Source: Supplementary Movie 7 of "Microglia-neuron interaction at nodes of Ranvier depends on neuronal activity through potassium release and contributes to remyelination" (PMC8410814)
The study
The authors image microglia and nodes of Ranvier (short unmyelinated gaps along myelinated axons) in mouse and human tissue, and test what neuronal activity and potassium channels do to their contacts, in normal myelin and during myelin repair.

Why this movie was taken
It is the remyelinating example, to set beside movies of an internode and a node in myelinated slices. It shows a cultured cerebellar slice from a CX3CR1-GFP/+ mouse, demyelinated with lysophosphatidylcholine (LPC) and filmed during remyelination. Green: microglia (GFP). Red: nodal structures, as β1Nav-mCherry clusters along Purkinje cell axons (lentivirus, neuronal promoter). The field was chosen because a process tip touched a node at the start. Dashed line: the axon. Arrowhead: initial contact position, drawn filled for contact and empty for no contact. Single panel; spinning-disk confocal, 10 µm z-stacks every 30 s for 10 min; frames realigned on the nodes. Scale bar, according to the legend, 5 µm.

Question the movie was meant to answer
How does a microglial process tip that starts at a node behave over 10 min in a remyelinating slice?

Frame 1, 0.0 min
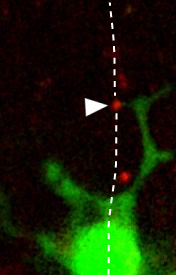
A microglial cell is touching a node of Ranvier on a Purkinje axon that is being remyelinated. The node is a short myelin-free gap where voltage-gated sodium channels regenerate the action potential; β1Nav-mCherry, a tagged sodium-channel subunit, marks it as a compact cluster on the traced axon. LPC strips myelin, and during repair sodium channels regroup, on Purkinje axons partly before new myelin arrives (PMC12929708). Such clusters may therefore be mature, re-forming or surviving nodes, and this frame cannot tell which.

Microglia normally survey tissue by extending and retracting actin-driven processes over minutes. In other slices this baseline surveillance depends on the cell's own THIK-1 potassium conductance, while ATP acting on P2Y12 receptors directs outgrowth toward damage (PMC5783715). Firing axons release potassium, so a node could plausibly signal to a nearby tip. The movie tests whether this tip stays, as an attracted or adhering process might, or moves on as in random surveillance.

At the start, the cell has a large GFP-filled soma and a few fairly thick processes. One climbs beside the axon, bears a stout side spur midway and forks near its end: a fine, faint twig reaches the node while the other branch heads away. Contact therefore rests on a slender tip, and light microscopy cannot prove that the membranes touch. A second β1Nav cluster lies beside the base of the same process, offering a neighbouring structure for comparison.

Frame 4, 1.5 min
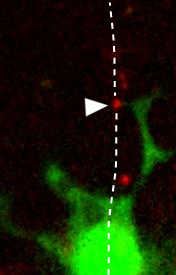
The microglial cell keeps its tip at the node while remodelling the rest of the same process, so the contact is not simply the still part of a still cell. The faint twig still spans the gap to the β1Nav cluster, somewhat dimmer than at the start, and the authors still score contact. Over the same 90 s, the sister branch pointing away from the axon shortens to roughly half its visible length and its outer part dims strongly, mostly between 0.5 and 1.0 min, leaving a dim stump. This would fit local actin disassembly in one branch while the other is held by adhesion or a nodal signal, but a shift of the branch in depth could contribute, and a minute and a half of persistence could also be chance.

The process also thins progressively where it passes the second β1Nav cluster, its GFP signal there falling by about half and leaving a dim thread to the soma. Cytoplasm has probably drained from this neck, or it has shifted in depth; a true break is unlikely, since the distal part keeps its shape and position. On the other side of the soma, a thick process narrows behind a rounded tip, so remodelling is not confined to the nodal process.

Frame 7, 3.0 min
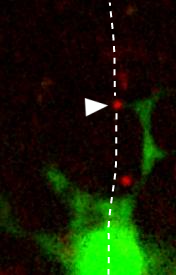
The microglial cell keeps its nodal contact through 3 min while its other protrusions continue to change, so the tip is outlasting some of the remodelling around it. The faint twig still reaches toward the β1Nav cluster at a steady brightness, the broader end of the process hardly moves, and the authors still score contact.

The clearest change on this process is the side spur midway along it, which draws back by about a third toward the shaft from 1.5 to 3 min. The sister branch goes the other way: from its stump it becomes visible again as a thin, faint extension, as a renewed probe or a small shift in depth would produce. Across the soma the rounded tip becomes slimmer and dimmer above a thinning neck. Local actin turnover could reshape these protrusions independently, since one retracts while another extends.

The dim thread past the second β1Nav cluster is faintest at 2 min and then recovers slightly, supporting a thin connection rather than a break. The twig's persistence fits adhesion or a nodal cue, but neither is measured here.

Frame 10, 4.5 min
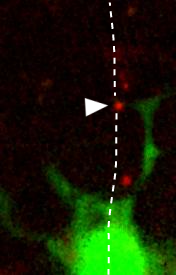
The microglial cell keeps its hold on the node while the fork that carries the twig drifts away from it, and the hold looks less static. At 3.5 min the twig almost vanishes in the middle of the gap, with a trace left beside the β1Nav cluster; by 4.0 min a thread spans the gap again. This could be a brief withdrawal and re-extension, or a filament too thin to detect in one stack, since other faint parts of the cell are dim at that moment too. From 3 to 4.5 min the twig has slightly more distance to span, as if it were paid out or gently stretched. The authors score contact throughout.

The sister branch, already faintly visible almost to the edge of the field at 3 min, fills gradually and by 4.5 min ends in a thin filament beyond it. Gradual filling fits continued probing by actin assembly, although depth could contribute.

The side spur goes on retracting to about half its starting length, and the shaft below the fork becomes slimmer, so membrane or cytoplasm may be redistributing along the process. The thread past the second β1Nav cluster persists. Across the soma, the process keeps dimming and its rounded tip fades, and the bright cell body begins to shift toward the side of the nodal process.

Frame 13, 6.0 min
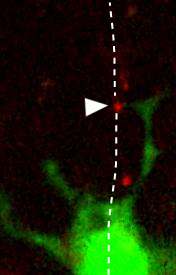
The microglial cell still holds its nodal contact at 6 min, again after a near-loss. At 5.0 min, when the fork sits farthest from the node, the twig fades to a blunt end short of the β1Nav cluster; by 5.5 min a faint thread spans the gap, and at 6 min it is beaded, with its last stretch not resolved. This could be withdrawal and re-extension, or a filament stretched thin enough to escape detection; the authors score contact throughout. Return to the same site is what adhesion or a nodal cue would favour.

The sister branch is broadest at 5.0–5.5 min, with a spread end reaching the field edge, and then draws back slightly and dims by 6 min, as exploratory actin assembly and disassembly would produce.

Elsewhere, two protrusions fill at the same time. A low lateral process goes from a faint trace to a continuous arm joined to the soma, and the process across the soma regains a rounded tip at 5.5–6 min after several minutes of dimming. Cytoplasm may be moving into both, or both may have tilted into the imaged depth. The bright cell body keeps its width but shifts as a whole away from the lateral arm, so this is displacement more than loss of soma on one side. The thread past the second β1Nav cluster persists.

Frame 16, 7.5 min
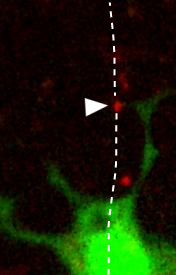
The microglial cell still holds its nodal contact at 7.5 min while the sister branch dims and fills again, so the same process goes on combining a lasting contact with exploration. The twig stays very faint and its last stretch is barely resolved, but it can be followed toward the β1Nav cluster at every time point and the authors score contact throughout. The sister branch is weakest at 7.0 min and reaches the field edge again at 7.5 min. Alternating loss and return fits cycles of actin assembly, set against a twig that keeps to one site.

The neck past the second β1Nav cluster becomes easier to follow at 7.5 min and joins the shaft to the soma, which supports an intact, thin connection. Some cytoplasm may have re-entered it, though a small depth change could do the same.

Across the soma, the refilled rounded tip holds until 6.5 min, then fades sharply by 7.0 min as the process tapers, consistent with partial withdrawal. The low lateral arm slims near the soma while its middle and far end brighten, the far end also thickening, so its content seems to move outward along it. The bright cell body continues its slow shift. The cell is therefore still remodelling around a contact that adhesion or a local cue may be holding.

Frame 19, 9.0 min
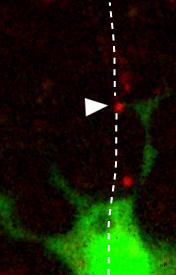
The microglial cell keeps its nodal contact at 9 min even as the process behind it thins again, so the hold does not depend on a thick, well-filled shaft. The twig is easier to follow toward the β1Nav cluster at 8.5 and 9.0 min, nearly as clear as at the start, which favours a persistent filament that hovers near the detection limit over a steadily failing contact. The authors still score contact.

The neck past the second β1Nav cluster loses its extra signal within 30 s of 7.5 min and then stays as a faint trace, so the refilling suggested then was brief. The distal shaft stays in place, so a connection too thin to detect along its whole length remains likelier than a break. The sister branch stays extended to 8.5 min, then becomes fainter at its far end.

Across the soma, the upper process loses its rounded tip and dims to a thin remnant, while the lateral arm thins midway and its base broadens. Cytoplasm may be draining back toward the soma, or these processes may be leaving the imaged depth. Bleaching is an unlikely cause, because the twig brightens over the same interval and the cell's overall GFP signal is level.

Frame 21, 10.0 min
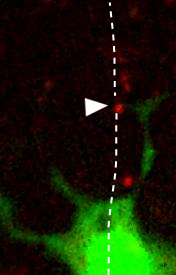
The microglial cell ends the movie still holding its contact: the twig points at the same β1Nav cluster, and the authors score contact at 10 min. Around it, the fork becomes slimmer and dimmer, and the sister branch's end fans out at 9.5 min and narrows to a thin filament at 10 min, so exploration continues beside the stable tip. The soma corner facing the neck sharpens into a point at 9.5 min, and a faint trace continues toward the shaft. This fits a thin, intact connection, perhaps under slight tension; it shows no clear refilling. The lateral arm again looks continuous through its narrow middle, which weakens the idea of general drainage toward the soma.

Over 10 min, then, this tip behaves as if retained at the node while neighbouring protrusions turn over. In the companion examples, the contact on an internode is scored as lost from 2 min onward, and a tip at a node in a myelinated slice leaves and returns, being scored in contact at 10 of 21 time points. The longer hold here would fit adhesion or a nodal cue, such as potassium released by activity, but one cell per condition, each chosen for its initial contact, cannot separate these from chance. That needs many cells and tests that alter firing or potassium channels.

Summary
Microglia survey tissue by extending and retracting actin-driven processes. Here one GFP-filled microglial cell keeps a fine twig at a β1Nav-marked node on a Purkinje axon in a remyelinating slice, while much of the cell remodels. The twig points at the node from 0 to 10 min, and the authors score contact throughout, although it nearly vanishes in the gap at 3.5 and 5.0 min, each time returning within 30 s. The fork drifts slightly away from the node until about 5 min and then partly returns.

The sister branch on the same fork loses about half its visible length by 1.5 min, refills gradually to 5–5.5 min, weakens by 7.0 min, reaches out again at 7.5 min and ends as a thin filament. A stout side spur midway along the shaft retracts from 1.5 min, to about half by 4.5 min and a small point by the end. The neck joining this shaft to the soma loses most of its signal in the first 2 min and stays a faint thread, briefly clearer at 7.5 min. Across the soma, one process dims, regains a rounded tip at 5.5–6.5 min and then fades to a thin remnant, while a lateral arm becomes continuous by 6 min. The nodal site is therefore held during surveillance, probably by adhesion or a local cue, neither of which is measured.

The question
The process tip stays at its initial node for 10 min, with perhaps two brief lapses at 3.5 and 5.0 min, while its neighbours extend and retract. The filled arrowhead scores contact at all 21 time points. In the companion examples the internode contact is scored only to 1.5 min, and the myelinated node at 10 of 21 time points with repeated returns. The movie answers the descriptive question partly: position is clear, but the twig's last stretch is near the detection limit and membrane contact is not resolved. It cannot show that the node causes the stability. These are single cells chosen for their contact, and neither firing nor potassium conductance is altered.

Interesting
The distal shaft stays near the node while its neck thins early to a thread. The node could anchor it, or cytoplasm could shuttle through the neck. The early thinning is fairly certain; the brief recovery at 7.5 min is small, and the cause is unknown. A membrane label, photobleaching recovery across the neck and severing the twig would test this.

The bright soma core shifts away from the lateral arm by roughly a tenth of its width relative to the nodes, keeping its width. The cell body may be moving while its tip stays anchored, although some tissue deformation contributes. A dark hollow near the soma's apex starts as an open, triangular gap beside the root of the upper process and becomes ringed by about 6 min. That origin favours a gap between processes over a phagosome holding myelin debris. Confidence is moderate for the shift and low for the hollow. Three-dimensional tracking, with lysosome and myelin labels, would help.

Elongated β1Nav signal beside the contacted node changes shape between frames. It could be channels regrouping, transport vesicles or another axon's structure. Confidence is low. Longer imaging with Caspr and ankyrin-G staining afterwards could distinguish these.

